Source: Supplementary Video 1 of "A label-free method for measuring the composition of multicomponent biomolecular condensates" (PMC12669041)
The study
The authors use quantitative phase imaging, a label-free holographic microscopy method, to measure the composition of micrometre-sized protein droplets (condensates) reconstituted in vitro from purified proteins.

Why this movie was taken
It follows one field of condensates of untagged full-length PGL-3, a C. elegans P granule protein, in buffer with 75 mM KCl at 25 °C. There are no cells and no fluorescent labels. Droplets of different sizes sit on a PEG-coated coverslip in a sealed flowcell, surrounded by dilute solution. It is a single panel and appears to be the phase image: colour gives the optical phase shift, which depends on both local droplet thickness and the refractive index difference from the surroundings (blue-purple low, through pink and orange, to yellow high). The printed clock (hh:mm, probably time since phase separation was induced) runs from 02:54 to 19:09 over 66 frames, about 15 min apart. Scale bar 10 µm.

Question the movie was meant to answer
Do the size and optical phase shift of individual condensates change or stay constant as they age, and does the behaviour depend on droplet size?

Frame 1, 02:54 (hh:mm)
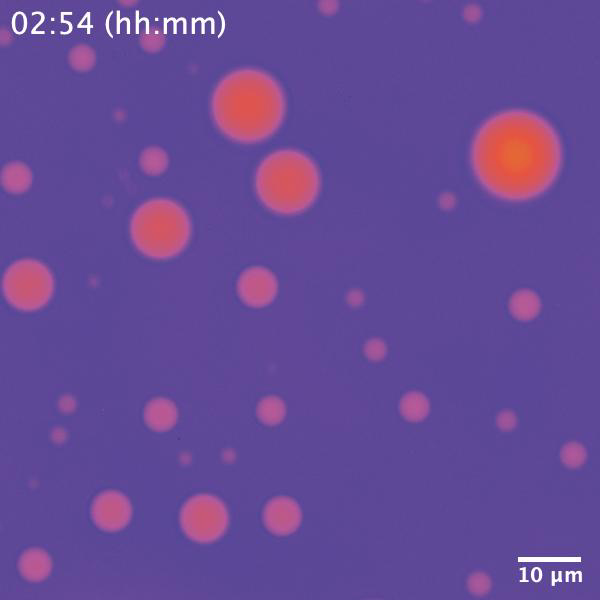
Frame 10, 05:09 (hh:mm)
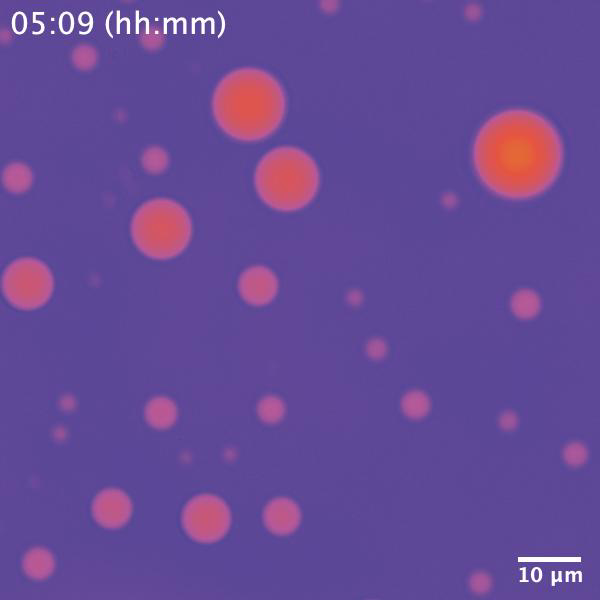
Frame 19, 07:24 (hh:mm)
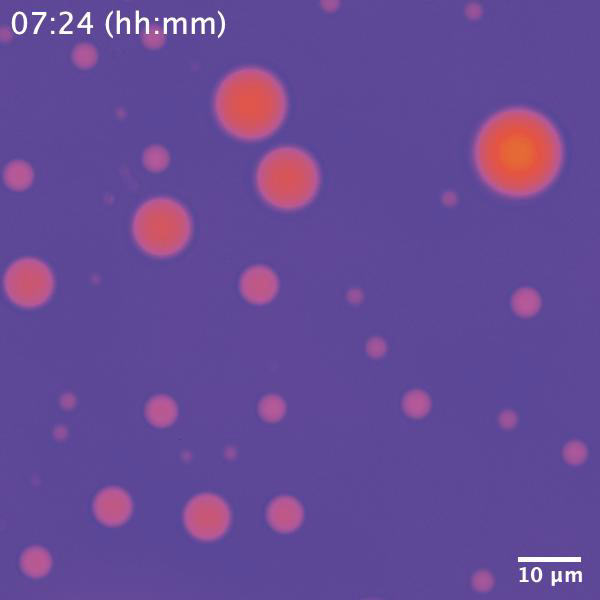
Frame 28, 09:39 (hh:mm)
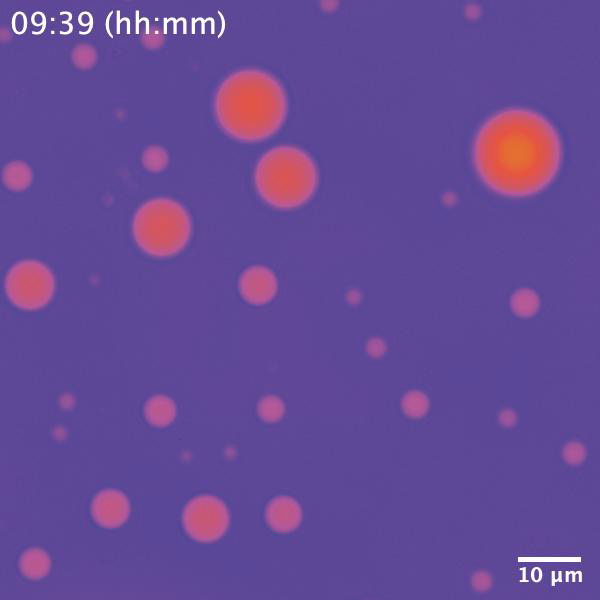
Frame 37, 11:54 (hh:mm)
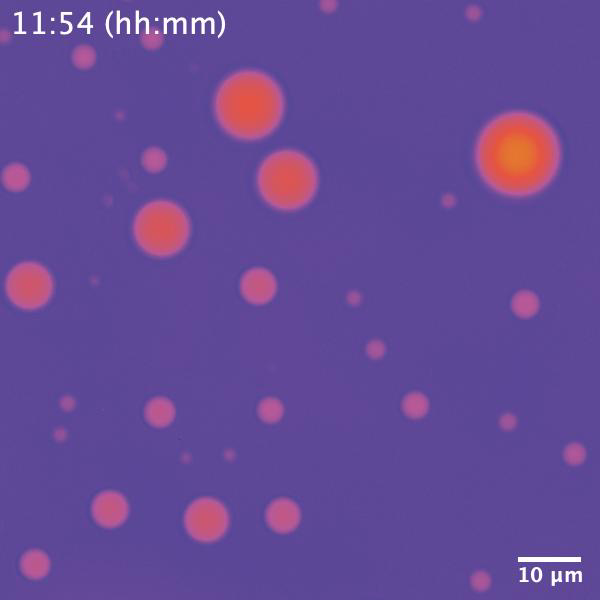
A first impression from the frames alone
Roughly twofold densification runs on one clock for all droplet sizes. The frames show that diameters fall by about a quarter to a third while central phase rises. A thinner droplet with a higher phase must have a higher refractive index. By my earlier estimates, index contrast follows nearly the same time course in large and small condensates. By inference, this speaks against a front moving in from the surface or transport-limited solvent loss, because either would finish much earlier in small droplets. It leaves slow rearrangement throughout the dense phase or a change in the shared buffer. Values come from picture colours, so the synchrony is firmer than the absolute twofold figure.

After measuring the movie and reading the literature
Protein droplets of all sizes densify together
Over about 16 hours, PGL-3 protein droplets of very different sizes shrink and become about twice as dense along nearly the same time course, which the source paper already plots and discusses.

First, what could not be tested: no droplets of different ages shared a chamber, the surrounding solution was not measured, and there is no second movie. The cause of the change is therefore inferred.

PGL-3 droplets contract over sixteen hours while the light passing through their centres is delayed more. A thinner droplet that delays light more must have become optically denser. The reader said that this is about twofold and keeps one clock across sizes. Both hold for the droplets that can be measured.

I tracked 24 droplets. For 18 of them, initial radius 1.6 to 7.1 µm, I matched the centre colour to that of a fresh droplet of known radius, which avoids most of the unknown colour scale. All 18 densified, 2.07±0.14-fold. They reached 1.5-fold at 14.7±0.4 h, between 14.2 and 15.4 h, although radius varies more than fourfold. Time scales with radius to the power 0.036 by one edge rule and 0.014 by another. Artificial lags of R to the 0.1 and above were recovered by the same code. The clock is nearly, but perhaps not exactly, common: by the first edge rule larger droplets lag slightly (p 0.02). A separate sphere fit gave flat half-times, but its colour scale fails for faint droplets and gave false-looking size trends, which I report and do not use.

A change eating inward from the surface, or limited by solvent escape, should take longer in proportion to radius or its square. That is excluded as the main pace-setter. By inference, solvent should cross a few micrometres in far less than hours, so this is no surprise. What remains is slow change everywhere in the dense phase, or a change in the shared solution. Size cannot choose between them. The authors argue against the second because the chamber is sealed, temperature is stable and more salt should dilute the dense phase. I favour the first at about three to one.

The finding is not new. The paper says that kinetics and extent of the concentration increase are nearly identical for all condensates, independent of size, and cites this movie. Fig. 3e overlays 23 droplets. Fig. 3f and 3g add that volume and molecule loss do depend on size; my volumes at 9 h show the same trend. Supplementary Notes 9 and 10 discuss the alternative readings. Related theory treats ageing shrinkage, and FUS offers a contrasting surface-driven case. The result is real, measured better by its authors and already explained as far as their data allow.

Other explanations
(a) Change in shared buffer or chamber: about 0.22. It fits a common course equally well. Against it, Supplementary Note 10: sealed chamber, temperature deviation under 0.02 °C, little light, and raised salt should lower dense-phase concentration. Slow pH or chemical change was not measured.
(b) Surface front or transport-limited solvent loss as the pace-setter: about 0.03. It predicts time scaling as R or R squared; measured exponents 0.01-0.04, and injected exponents of 0.1 and above would have been seen. Solvent exchange over micrometres should also be far faster than hours (inference), so this rival was weak from the start. A minor surface or transport contribution to the small lag is not excluded.
(c) Display, focus or unwrapping artefact: about 0.03. Radius falls while centre phase rises, and the authors' raw fits with best-plane selection agree.
(d) Refractive increment change at fixed concentration: about 0.02; volume loss shows real contraction and the increment would have to double.
The extra, size-dependent volume loss is separate: Ostwald ripening (main text) or adsorption to chamber surfaces (Note 10) are the authors' suggestions.

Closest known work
PMC12669041 (source, opened): same data, same result. Left as new: nothing of substance, only an explicit size exponent with an injected-lag control and the stated argument against a front.
Jawerth et al. 2020, Science: PGL-3 ageing and shrinkage; not opened, known through citation in the source.
PMC12788796 (passages opened): theory of condensate volume change on ageing; no size test seen.
PMC11759064 (passages opened): simulated solvent expulsion in ageing, with a boundary crust, unlike the uniform course here.
PMC11288893 (abstract passage opened): FUS ageing at droplet surfaces, faster with more surface; a contrasting case.
PMC12291466 (passages opened): PopZ droplet size and index over time by holography; no common densification seen in those passages.
PMC13383162 (passages opened): ageing model in which dense-phase concentration can shift.

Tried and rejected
Self-calibrated colour-to-phase scale from sphere shape: fails at low phase, so absolute index, folds and molecule number from it were dropped, although some of its size trends went against the reading (first run crashed). Only its upper part is used, to extend colour matching to the largest droplets. Times of steepest shrinkage and colour rise were too noisy below about 2 µm radius. Six of 24 droplets (eight by contour) were left out for blur. Literature searches for an independent report of size-independent densification found none besides the source.

